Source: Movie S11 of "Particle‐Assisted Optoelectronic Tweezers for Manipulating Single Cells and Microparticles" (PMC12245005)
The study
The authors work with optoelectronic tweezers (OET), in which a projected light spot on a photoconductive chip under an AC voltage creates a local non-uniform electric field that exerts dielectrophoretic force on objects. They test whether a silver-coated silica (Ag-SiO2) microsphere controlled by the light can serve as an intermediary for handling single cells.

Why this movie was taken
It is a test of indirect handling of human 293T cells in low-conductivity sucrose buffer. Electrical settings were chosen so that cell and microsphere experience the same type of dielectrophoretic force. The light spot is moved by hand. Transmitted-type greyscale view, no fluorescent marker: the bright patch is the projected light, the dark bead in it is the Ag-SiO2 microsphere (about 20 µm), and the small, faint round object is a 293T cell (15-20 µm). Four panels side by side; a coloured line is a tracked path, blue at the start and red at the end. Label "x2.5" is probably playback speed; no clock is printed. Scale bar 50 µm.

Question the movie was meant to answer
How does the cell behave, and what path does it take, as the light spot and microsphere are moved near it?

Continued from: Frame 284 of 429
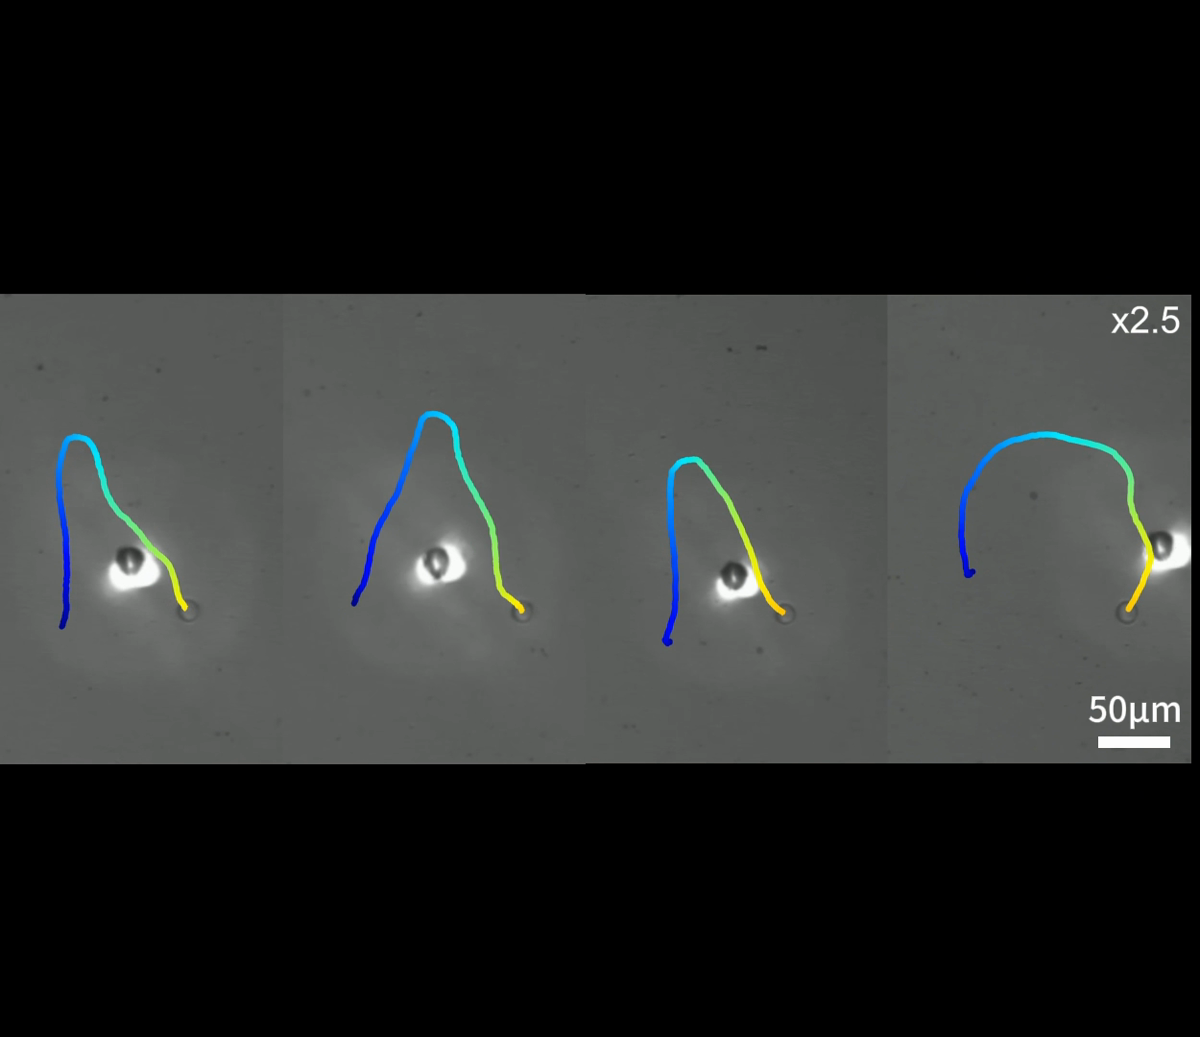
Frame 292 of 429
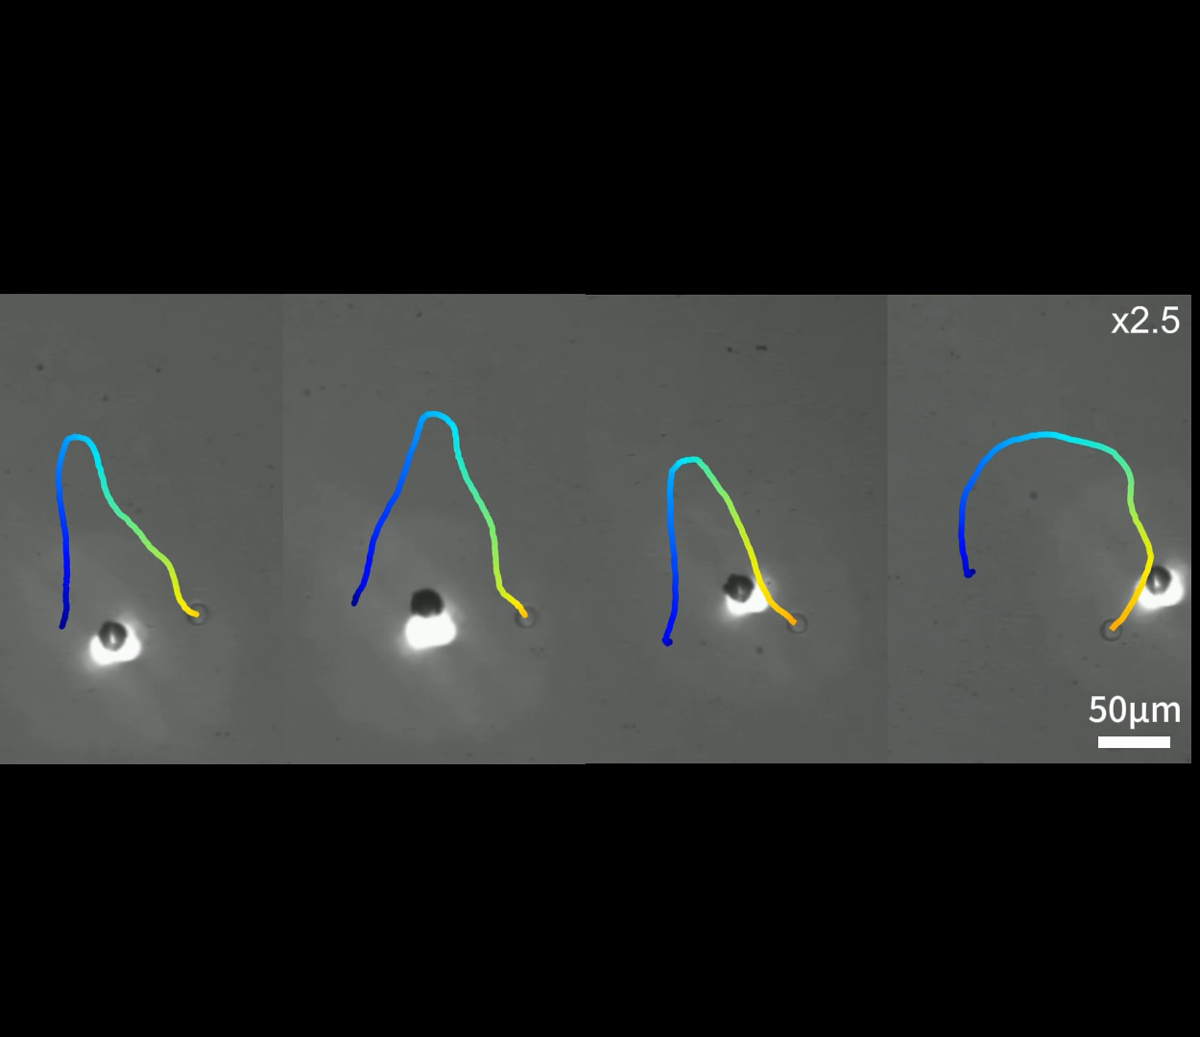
The beads are being carried to new sides of the cells, and each cell's response depends on how near its bead remains. The first bead makes a fast repositioning move of about 53 µm past its cell's flank. The cell shifts only about 7–9 µm, bending away, and slows sharply as the gap widens from about 53 to 62 µm, consistent with a push that fades with distance. The second cell still creeps about 5 µm outward some 70 µm from its bead, slower than before, so the weak outward drift I noted there is dying away but not gone. Its light then slips ahead and the bead trails after it.

Nearer cells still respond. The third retreats about 11 µm although its bead stays almost parked for most of the interval, and the gap relaxes by about 3 µm. The fourth travels about 16 µm diagonally away from a bead moving nearly straight, ending about 47 µm apart. Its heading lies between the lines from bead and light, so it cannot separate dipole repulsion from light-driven flow. All four cells stay round.

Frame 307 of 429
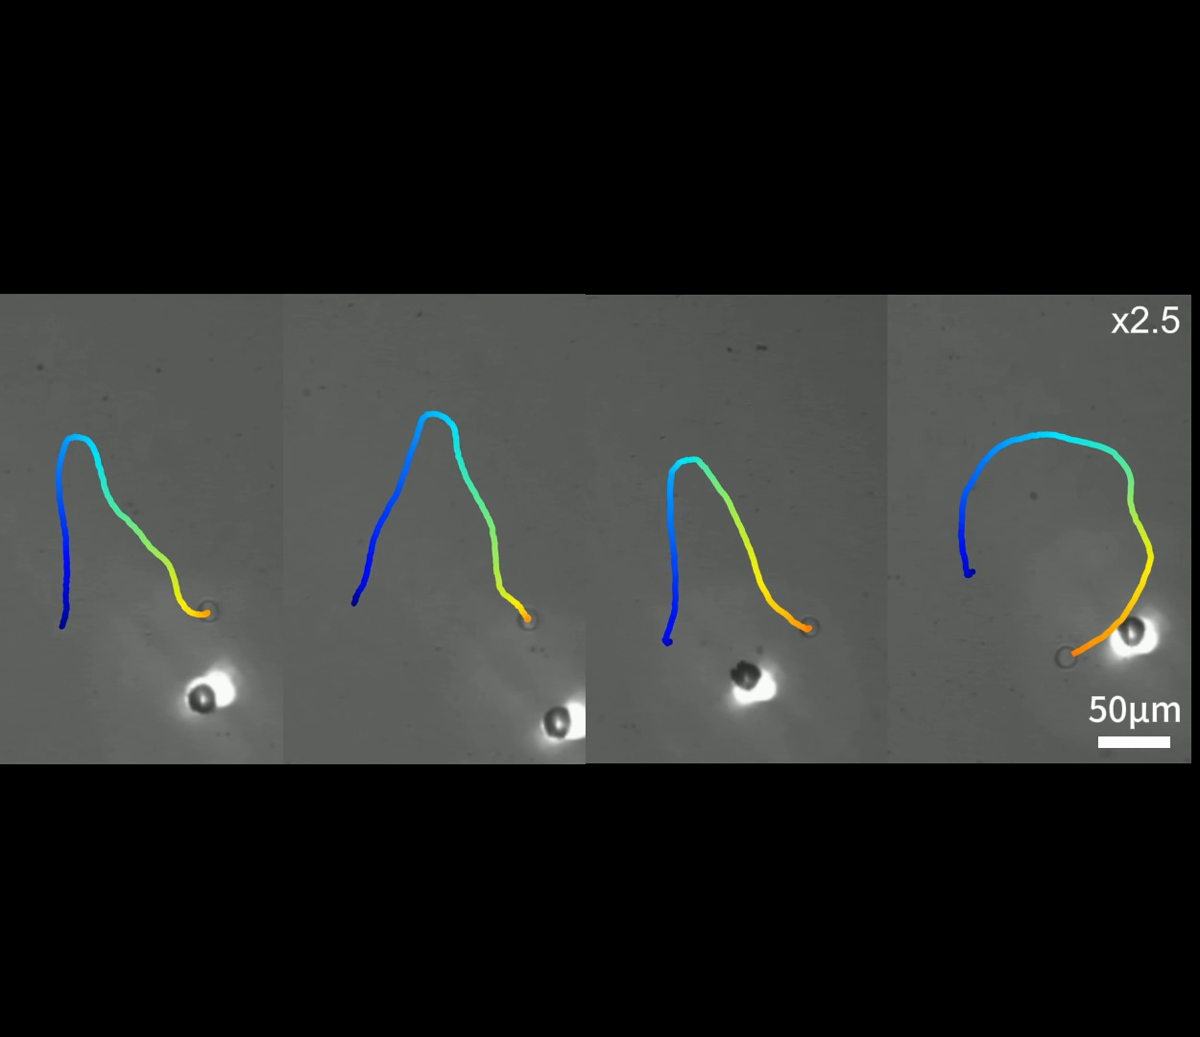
The beads are being carried around to new flanks, and these moves show how short the reach of the push is. The second bead trails its light through about 123 µm, circling its cell at roughly 67–75 µm, yet the cell shifts only about 3 µm. A similar gap let the cell creep outward before; the difference now is that the light no longer lies on the cell-facing side of the bead, so light position as well as bead distance seems to set the strength of the push. The first bead makes a similar 75–80 µm sweep at about 58–66 µm, and its cell creeps away about 8 µm.

The third cell connects these cases: it backs off about 10 µm while its bead is within about 50 µm, then stalls as the gap widens to 55 µm with the light on the bead's far side. The fourth stays coupled at 48–50 µm, travelling about 37 µm and curving sideways as its bead moves mainly across. Dipole repulsion can explain both dependences if the light's fringe field also polarises the cell, though light-driven flow is not excluded. All four cells stay round.

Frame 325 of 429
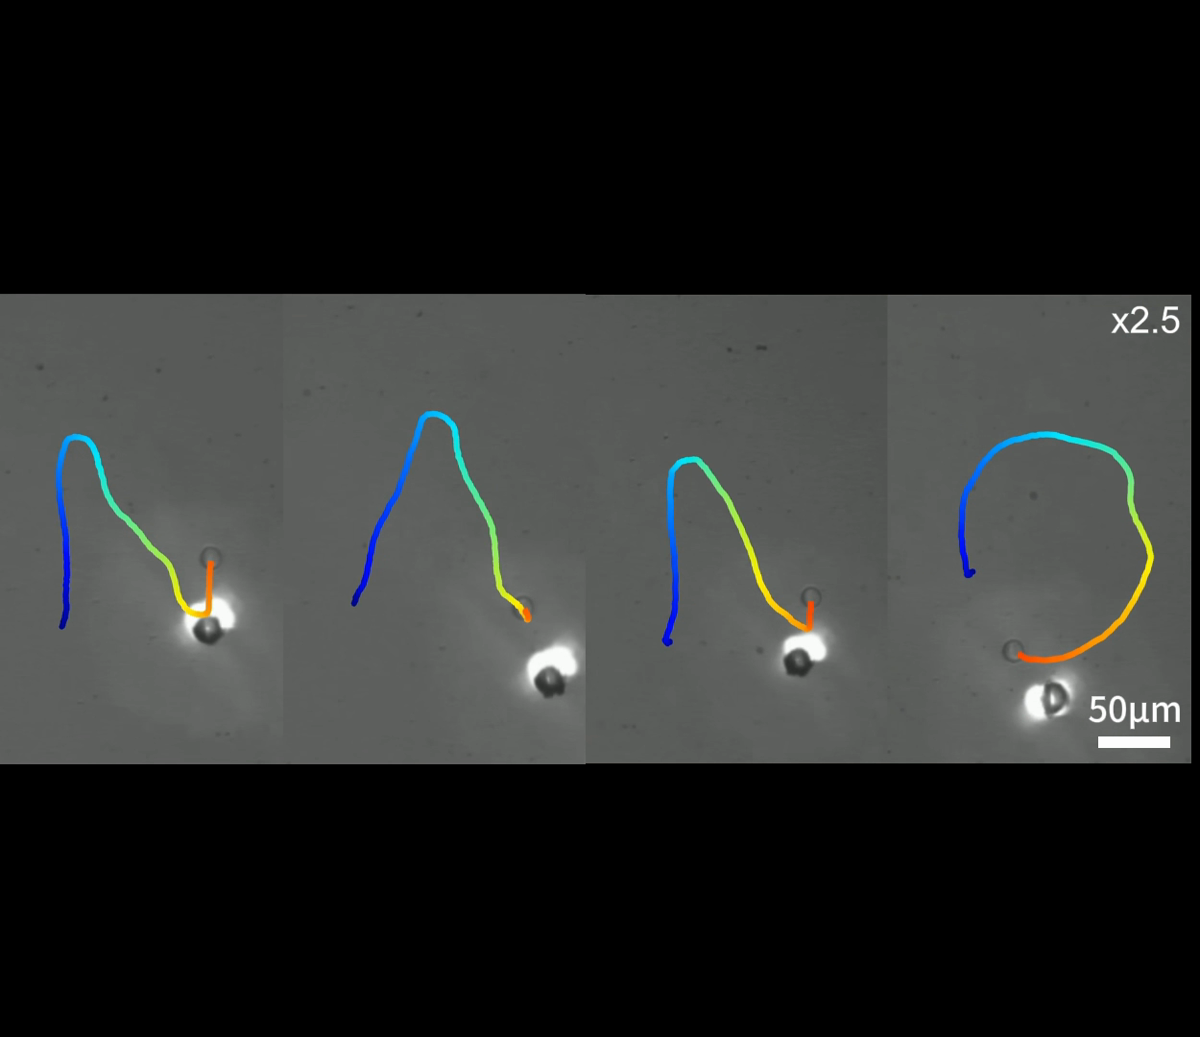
The operator has now brought the beads onto new flanks, and the cells respond again, each being driven off sharply once its bead comes near. The first cell turns almost at right angles and retreats about 37 µm as the gap shrinks from about 61 to 50 µm. The third barely moves at about 55–57 µm while its bead is carried round, then covers most of its 21 µm once the gap is below about 50 µm. The second stays put near 70–75 µm and begins its 9 µm retreat only late, as its bead closes to about 55 µm. These delays strengthen the case for a steeply fading push.

The fourth bead cuts diagonally across, and its cell curves the other way for about 36 µm, closer to the bead's line than the light's. The third cell's heading, however, fits its offset light slightly better, so bead repulsion alone may not explain every turn; flow driven from the light could contribute. All four stay round.

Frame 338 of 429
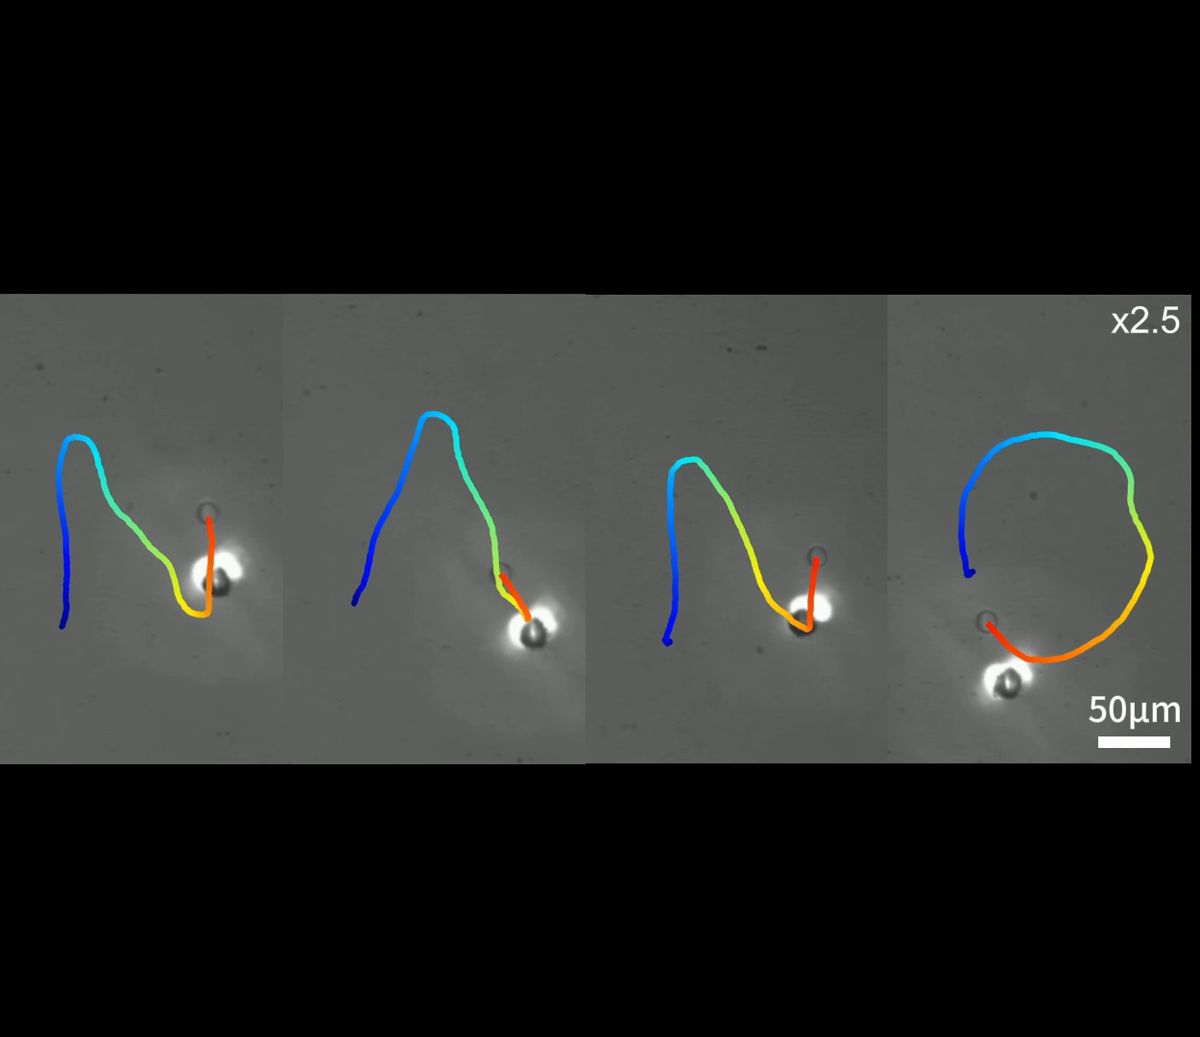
All four cells are again in steady non-contact pushing, travelling about 27–32 µm, and the second cell's stall is reversed simply by bringing its bead back into range. As that gap closes from about 55 to 48–50 µm, the cell moves off continuously, nearly retracing its own path in the opposite direction. This reversibility fits a passive body in viscous fluid, with no sign of lasting attachment to bead or chip.

The fourth cell curves diagonally, closing its loop to within about 36–40 µm of its tracked start, although its bead moves mainly across; the gap stays near 44–48 µm. The first and third cells are driven fairly straight, with final gaps of about 47–50 µm. The second and third cells' headings lie within about 5° of both the bead-to-cell line and the line from the light, slightly nearer the light's, so they do not separate the two sources. Like-dipole repulsion remains probable, with radial flow not excluded. The cells stay round.

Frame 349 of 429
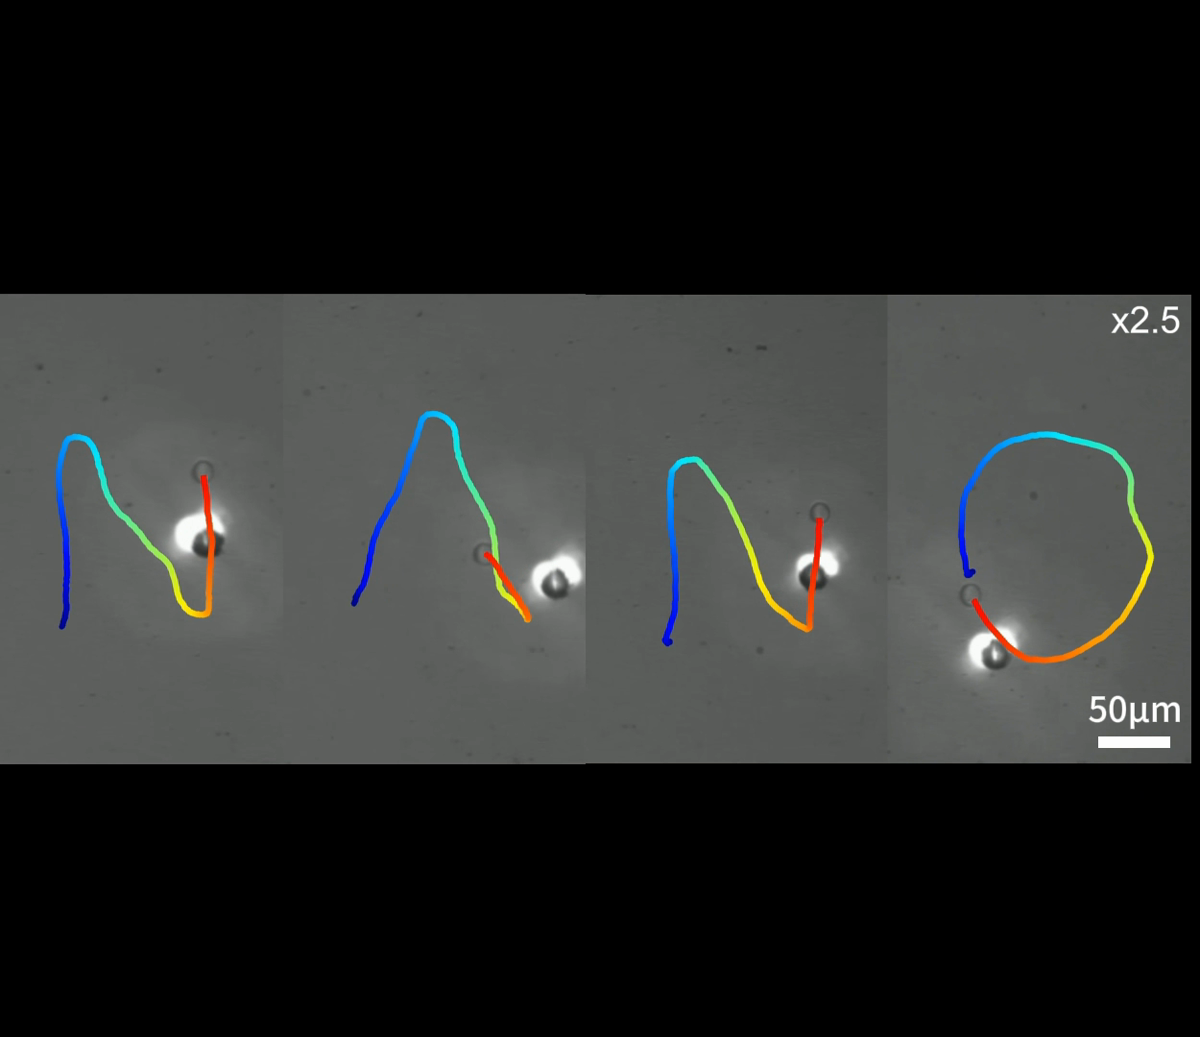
The operator is already turning the second cell again, while the fourth is brought almost back to its start. The second bead first follows its cell, then swings toward the flank after its shifted light, moving about 37 µm in all. The cell slows and turns more sideways, travelling about 19 µm as the gap widens from roughly 48 to 54 µm. It is again neither towed nor copying the bead, as expected if the push rotates and weakens.

The first and third cells are driven about 30 µm, with final gaps near 50 and 45 µm. The first keeps drifting slightly toward the side to which its light has shifted, fitting the bead-to-cell line and modestly disfavouring light-centred outward flow. The fourth travels about 23 µm to lie roughly 15 µm from its tracked start, but its heading runs about 10° off the lines from both bead and light, so something besides a simple outward push, perhaps local flow, may contribute. All four cells stay round.

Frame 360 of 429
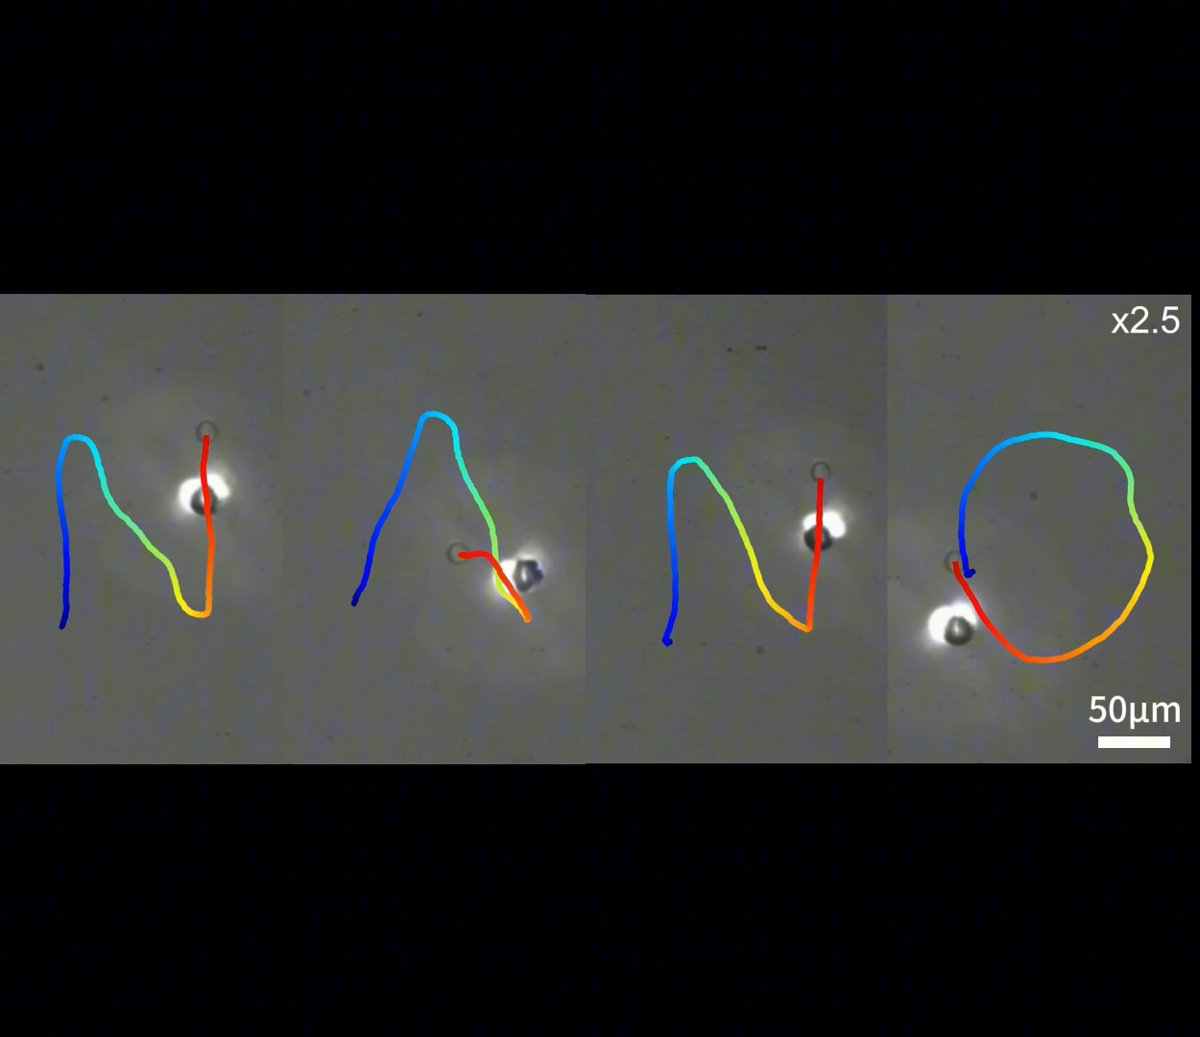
The fourth cell has now been herded around an almost complete loop, passing within about 11 µm of its tracked start, less than one cell diameter. It travels about 25 µm as its bead slides beneath it, and its path bends away from the bead. Late on, the light leads the bead to one side, yet the cell's heading stays closer to the bead-to-cell line, again modestly favouring repulsion by the polarised bead over flow from the light.

The second cell completes its turn. It slows while its bead comes almost level with it, then runs sideways as the bead is drawn after light shifted to its cell-facing side, covering about 19 µm with a final gap near 50 µm. Even with that light between bead and cell, the cell retreats, although bare light at this setting attracts such a cell (companion movie); the bead's presence therefore overrides the pull of the light. The first and third cells advance about 28 µm with final gaps of 44–49 µm. All four stay round.

